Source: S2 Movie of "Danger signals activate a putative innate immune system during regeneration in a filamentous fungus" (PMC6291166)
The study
The authors cut hyphae of the soil fungus Trichoderma atroviride with a scalpel, film the cells, and test what calcium, extracellular ATP, reactive oxygen species and MAP kinases do in the response to injury and in hyphal regrowth.

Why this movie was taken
It is the undamaged counterpart of a movie of a scalpel-injured hypha. The wild-type strain carries plasmid pEM12, which expresses the calcium sensor GCaMP6 (green, brighter when cytosolic free calcium rises). No injury or drug is mentioned for this movie. Colonies were grown on thin agar medium on glass slides and imaged by confocal laser scanning microscopy (488 nm excitation, 60x oil objective). Single panel, green channel on black. The caption describes projections of image stacks captured over a 5 min period, but the printed clock runs from 0 to about 3 min 23 s over 129 frames (about 1.6 s per frame if evenly spaced). Scale bar 10 µm.

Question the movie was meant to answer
How does the calcium sensor signal in a hypha behave over a few minutes when the hypha is not injured?

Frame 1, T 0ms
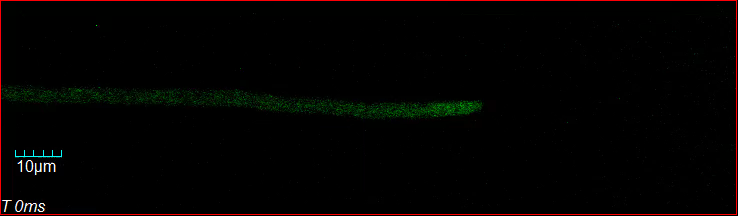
This is the leading end of a *Trichoderma atroviride* hypha, a walled tube about 3-4 µm wide with roughly 100 µm in view, ending in a tapered apex. In filamentous fungi generally, such a hypha extends only at its tip: turgor pushes on a soft apical wall, while vesicles carried forward along the cytoskeleton fuse there and supply membrane and wall-building enzymes. Pumps, antiporters and buffering keep resting cytosolic calcium near 50-100 nM, so brief entry through channels or release from stores can act as a signal (PMC7617832). In *Aspergillus nidulans*, calcium pulses accompany stepwise tip extension, whereas unstimulated *A. fumigatus* germlings carrying GCaMP showed no local rises (PMC7617832), so neither behaviour can be assumed here.

GCaMP6 brightens when calcium binds its calmodulin domain. With no cut made, the movie asks what calcium does spontaneously, the baseline against which an injury response must be judged.

At the start, the hypha is intact. The sensor is brightest over the last 10 µm or so, about 1.6 times the stretch just behind and about four times the older shank. That fits a tip-high calcium gradient, but a single-wavelength sensor could also look brighter where organelle-poor cytoplasm holds more of it, or where the tip lies better in focus. One frame cannot show whether the tip is growing, or whether its calcium is at rest.

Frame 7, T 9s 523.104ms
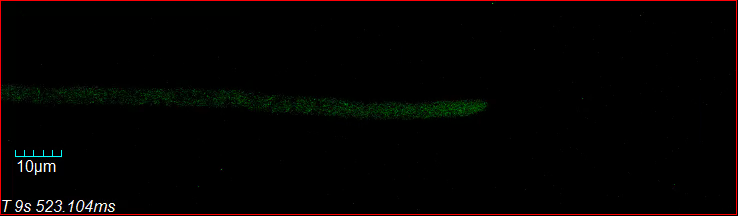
The hypha is alive and growing at its tip: the apex advances by about 1 µm in 9.5 s, roughly 6-7 µm per minute, while the gentle bends in the shank shift much less. That separates apical extension from sliding of the whole cell, although one micrometre is a short distance for an exact rate. To sustain it, vesicles are presumably fusing with the apical membrane, adding membrane and wall-building enzymes as turgor stretches the soft new wall.

Calcium at the apex may already be fluctuating. GCaMP6 over the last 10 µm is slightly raised at about 5-6 s, then falls by about a quarter by 9.5 s. The older shank fades too, by roughly half as much, so some of the fall is probably bleaching or a focus change, and the rest may be calcium being pumped out or returned to stores. The brighter zone keeps pace with the advancing tip, as either a tip-high calcium gradient or sensor-rich apical cytoplasm would. Extension proceeds without a large calcium surge, though not at a flat calcium signal.

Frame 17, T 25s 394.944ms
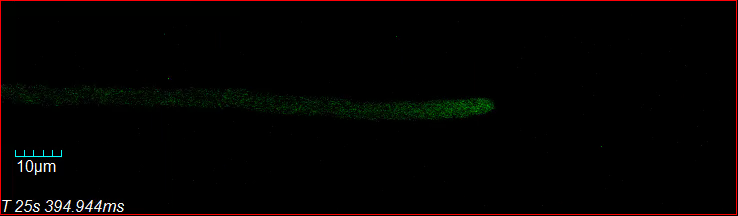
The hypha keeps extending while calcium at its apex probably falls and then rises. GCaMP6 over the last 10 µm first drops to about 600 units from 720, its lowest yet, around 12-17 s, completing the decline that began near 6 s. It then climbs from about 20 s and is half as bright again by 25 s, while the older shank does not brighten, so a general change in illumination or detection is unlikely. However, the apex also looks blunter and fuller than at the start, so a tip settling into better focus, or more sensor-filled cytoplasm there, could contribute.

The rise seems to begin at the very tip and to reach tissue-free cytoplasm some 12-20 µm behind it one to two seconds later. Calcium could enter through apical channels, perhaps stretch-activated ones, and spread or trigger release from nearby stores as it goes; this movie cannot tell these apart. Pumps and buffers would limit the reach, and the old shank stays dim.

The apex gains about 1.5 µm in 16 s, close to 6 µm per minute, although a forward shift of the whole hypha by a few tenths of a micrometre may inflate this. Growth neither stalls nor clearly surges as the signal climbs.

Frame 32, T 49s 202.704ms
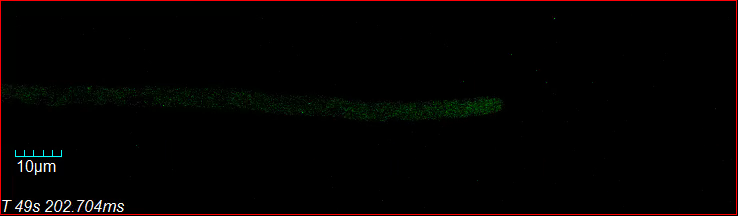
Calcium at the apex rises and falls twice in succession while the hypha grows. The elevation seen at 25 s peaks near 28-30 s, dips at 32-33 s, then climbs to a second and higher peak at about 36-41 s, the brightest so far. GCaMP6 then nearly halves, down to its low at 49 s. The hypha's width at the apex is the same in bright and dim scans and the older shank barely changes, which weakens focus drift and bleaching as explanations, though neither is excluded.

If this is calcium, entry or release at the apex probably slackened while pumps and exchangers returned it to vacuole, ER or the outside. The decline takes seconds, slow enough for the sensor to follow. The second rise weakens with distance and appears about two seconds later 16-22 µm behind the tip; beyond about 25 µm it is lost. That looks like spread or short-range release that dies away, and no wave runs on along the shank.

The apex gains nearly 2 µm in 24 s, about 4.5-5 µm per minute, slower than before. It advances through both bright and dim phases, and more slowly, near 4 µm per minute, around the second peak.

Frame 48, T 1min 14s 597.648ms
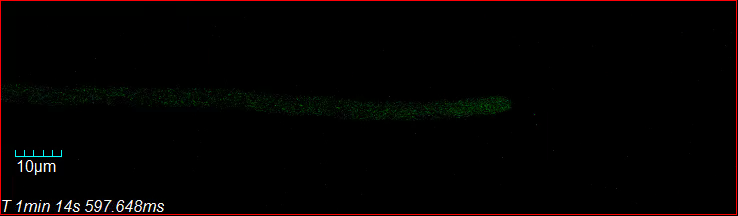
Calcium at the apex probably rises and falls again: GCaMP6 recovers from its low at 49 s to a peak at 57 s, about 40% brighter over the last 10-12 µm and weaker for some 10 µm behind, and is dim again by 62 s. A partial recovery near 67 s is close to scan-to-scan flicker. Recovery after the earlier low argues against bleaching, and the shank again changes little. The apex looks blunter and wider when bright and more tapered at 62 s, however, so focus or a dim edge becoming visible may contribute.

The apical cytoplasm could be clearing calcium and then admitting or releasing it again. This peak is smaller than the one before it and follows it by about 17 s, so these are repeated local fluctuations, not yet a rhythm. In other fungi such pulses have been linked to secretion and actin remodelling, but neither is visible here.

The tip gains nearly 2 µm, about 4 µm per minute on average, but unevenly. It hardly advances between 54 and 63 s, around and just after the peak, then moves quickly until about 70 s. Calcium could be pausing wall expansion, or growth could be arriving in steps for another reason; a dimming edge may exaggerate the pause.

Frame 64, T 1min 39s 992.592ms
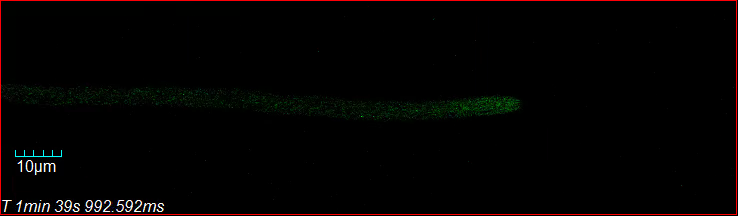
Calcium at the apex appears to begin another rise after a quieter spell. From 75 to 95 s, GCaMP6 there varies only as much as neighbouring scans do, on a slow downward drift; it then climbs from about 96 s and by 100 s is about 50% brighter over the last 12-14 µm, while the older shank stays dim. The apex is tapered as it brightens, which weakens the earlier concern that bright phases simply accompany a blunter, better-focused tip. The rise develops within about 5 s, however, and its course is not yet visible.

A burst of entry through apical channels or release from nearby stores, briefly outrunning the pumps, would explain this. It comes about 43 s after the previous peak, whereas earlier peaks were some 12 and 17 s apart, so the fluctuations look irregular rather than clock-like.

The tip gains about 2 µm, still near 4.5 µm per minute, through the quiet spell too, and runs a little faster, near 6 µm per minute, from about 92 s as the new rise begins. Extension therefore does not need a resolvable calcium rise at every moment, although smaller or faster local signals could be missed.

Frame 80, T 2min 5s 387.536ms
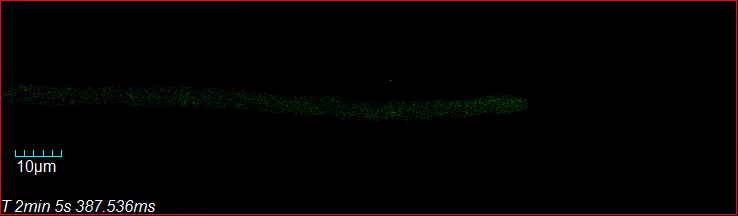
Calcium at the apex completes one rise and makes another, so these look like repeated local transients. GCaMP6 fades from its high at 100 s to near its low level by 108-113 s, climbs again to a sharp peak at 117-118 s, about 60% brighter over the last 10-14 µm, and is back down by 124-125 s. The older shank does not brighten with it, and the apex is no wider than at the previous peak. Recovery again argues against bleaching, though small focus shifts remain possible.

This peak follows the last by less than 20 s, after gaps of about 12, 17 and 43 s, which supports irregular bursts over a clock. Entry or release at the apex probably flickers on briefly, with pumps and buffers restoring the low level within several seconds. The signal fades out within roughly 15-20 µm of the tip, where it also lingers slightly longer, as calcium spreading back and being cleared would do; no wave runs further.

The tip gains about 1.6 µm, near 4 µm per minute, again unevenly. It hardly advances from 100 to 108 s as the signal falls, moves at 6-8 µm per minute from 108 to 117 s as it rises, then slows. Extension may be stepwise, with fast spells ahead of the calcium peaks, but so few events cannot establish coupling.

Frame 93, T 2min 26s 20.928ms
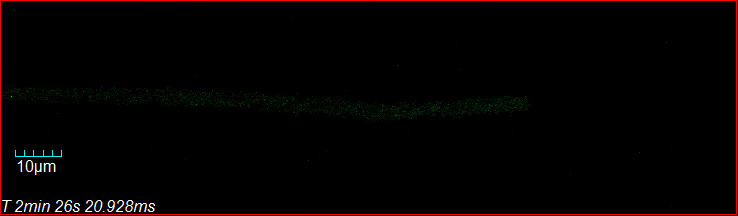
Calcium at the apex settles into a quiet spell, with no new rise. With the previous pulse over, GCaMP6 over the front 25 µm goes on fading gradually, by about a quarter to a third, until 133-137 s, while the older shank loses less. It then varies only as much as neighbouring scans do. Apical calcium may be settling to a lower level as pumps and buffers outpace entry or leak from stores, although the tip drifting slightly out of focus would look similar.

The last scan is dimmer, but the whole hypha fades with the tip, by about a fifth. A small focus shift or a detection change therefore explains it better than a simultaneous fall in calcium along 100 µm of cell.

The apex gains roughly 1 µm in 21 s, near 3 µm per minute, so extension has probably slowed. The faint leading edge could hide part of the advance. Slowing during low calcium might suggest coupling, but growth continued at about 4.5 µm per minute through the earlier quiet spell, so low calcium alone does not explain it. Turgor or vesicle supply may have declined, though neither is visible.

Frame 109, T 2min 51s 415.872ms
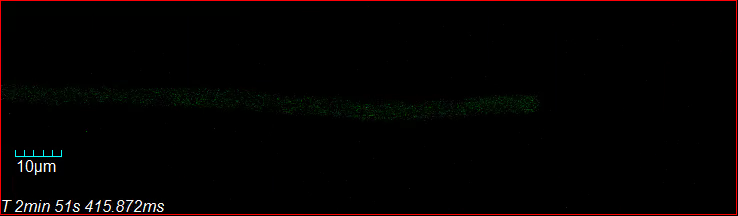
The hypha keeps extending while calcium at its apex stays quiet. GCaMP6 at the apex recovers from the dim scans around 146-148 s and is brighter by 151-155 s, but the whole shank recovers in step and by a similar proportion. The contrast between apex and shank hardly changes, so this is better explained by focus or detection returning than by a new burst of calcium. It also shows that the dim scans were not bleaching or a lasting calcium fall.

From then to 171 s the apex remains modestly brighter than the shank, about three times the oldest part in view, and flickers no more than neighbouring scans do. Entry, leak from stores and removal by pumps are probably close to balance, although sensor-rich apical cytoplasm could account for a steady contrast. No signal travels toward the shank.

The apex gains about 1.5 µm in 25 s, near 3.5 µm per minute. From 125 to 171 s the average is about 3 µm per minute, still slower than at first, and it is sustained without any distinct calcium pulse. A slower supply of vesicles or lower turgor could explain the slowing, but neither is visible.

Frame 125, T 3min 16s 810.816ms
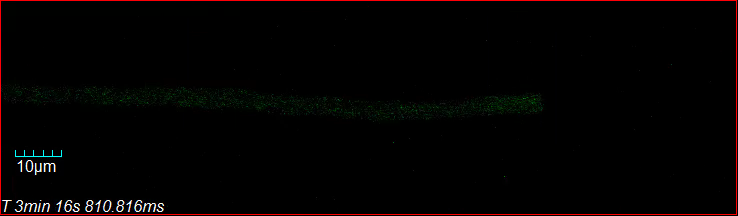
The hypha is still extending, but more slowly: its apex gains roughly 0.9 µm in 25 s, a little over 2 µm per minute against about 6 at the start. The leading edge stays visible throughout, so a hidden tip explains this less well than it did near 146 s, and the slowing is probably real. Less vesicle delivery, lower turgor or stress from imaging could each cause it; none is visible. The apex is also blunter than at the start, as a slowing tip can be, although focus could contribute.

Calcium at the apex makes no distinct new pulse. GCaMP6 stays modestly raised over the last 10-12 µm. In several scans from about 179 to 192 s the whole hypha brightens by up to a third, apex and shank together, so a slight focus or detection change is more likely than calcium rising along the entire cell. By 197 s the shank has dimmed somewhat while the apex remains brighter, consistent with calcium kept high locally, or with sensor-rich cytoplasm there.

Across about 13 µm of growth, the uninjured baseline is therefore weak, irregular apical fluctuation that fades out within some 20-30 µm of the tip, with no large surge and no wave running down the shank.

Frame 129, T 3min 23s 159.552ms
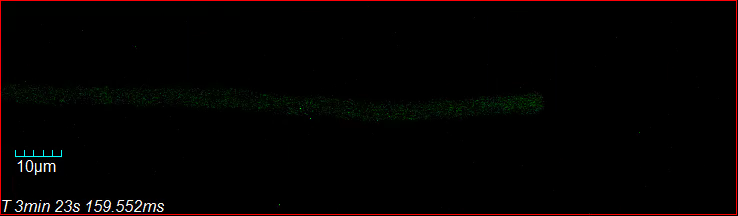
The hypha shows no distinct calcium event in these last 6 s. GCaMP6 edges up by about 10% over roughly the last 10 µm at 200-202 s while the older shank does not, then slips slightly at 203 s; both changes are within scan-to-scan flicker. Calcium entry or release at the apex is probably still balanced by pumps and buffers, although sensor-rich cytoplasm could account for the steady part of the tip brightness.

The apex moves forward by at most about 0.2 µm. That is compatible with the recent 2 µm per minute but too little to distinguish slow extension from a brief pause.

The recording ends with the hypha intact and no calcium wave having been resolved along its older part. A large surge or a wave spreading the length of the hypha after a cut would therefore stand out from this baseline, whereas a small apical flicker would not. One hypha over 3 min cannot show how often uninjured cells make larger spontaneous transients.

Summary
A *Trichoderma* hypha extends at its apex, where turgor stretches soft wall and vesicle fusion presumably supplies membrane and wall-building enzymes. Pumps and stores normally keep cytosolic calcium low, so local entry or release can act as a signal. Here the intact tip advances 13-14 µm in 203 s, averaging about 4 µm per minute, while the older bends shift by no more than about 1 µm. Extension runs near 5 µm per minute until 100 s, about 3.4 from 100 to 171 s, and a little over 2 thereafter. It is uneven, with near-pauses at 54-63 and 100-108 s and faster spells after them.

GCaMP6 is brighter over the last 8-14 µm than in the shank throughout. It falls from an early high near 6 s, then peaks at about 28, 36-41, 57, 100 and 117 s, rising by 40-60% or, for the largest, nearly doubling, and falling back within seconds. After about 135 s no distinct pulse is resolved. The early peaks reach some 20-30 µm behind the tip, weakening with distance and probably arriving 1-2 s late. This suggests irregular entry or release, spreading a short way and cleared by pumps and buffers. Apex and shank are both about half as bright at the end as at the start, or less, which bleaching or focus drift could explain as well as falling calcium.

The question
In this uninjured hypha, the calcium sensor stays weak, higher near the apex, and fluctuates there by up to about twofold without a large surge or a wave along the shank. The movie answers this partly. The tip contrast is visible at 0 s; the apex is brightest at 41 s, dim at 49 s, clearly brighter than the shank at 100 s, and weak at 171 s and 203 s. The scale of these changes is small beside the companion movie, where GCaMP6 along the whole visible length of cut hyphae jumps at least about eightfold, to near saturation, within a scan or two of the scalpel's arrival. The absence of such a surge here is well supported. The pulses are less certain, because single-wavelength GCaMP6 also follows sensor amount, focus and bleaching. One hypha cannot establish how often uninjured cells produce larger transients; in the companion movie one hypha brightens severalfold in its older part before the scalpel's effect appears.

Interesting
1. Calcium near the apex fluctuates irregularly, with gaps between peaks of roughly 12 to 43 s, and the signal seems to spread back before dying out. This could reflect bursts of channel opening, store release or diffusion. Confidence is moderate for the pulses and low for the delay, which is about one scan; a ratiometric sensor, faster volumetric imaging and removal of external calcium would test it.

2. Extension looks stepwise: fast spells tend to precede calcium peaks and slow spells to follow them. In root hairs, calcium rises follow bursts of growth, and *Aspergillus nidulans* also shows calcium oscillations (PMC4860496). The unevenness exceeds the tracking noise, but the coupling does not clearly exceed chance here, and growth continues through quiet spells. Subpixel tip tracking with an inert membrane marker over many hyphae, plus calcium chelation, would test it.

3. Extension slows, especially after 171 s, and the apex ends blunter than it began. Lower turgor, reduced vesicle delivery or light stress could do this. The slowing is probably real; a small forward shift of the hypha inflates the earliest rate, and the shape change may be partly focus. Varying laser dose, imaging an unexposed control in transmitted light, and labelling the vesicle supply centre at the tip with FM4-64 would separate these.

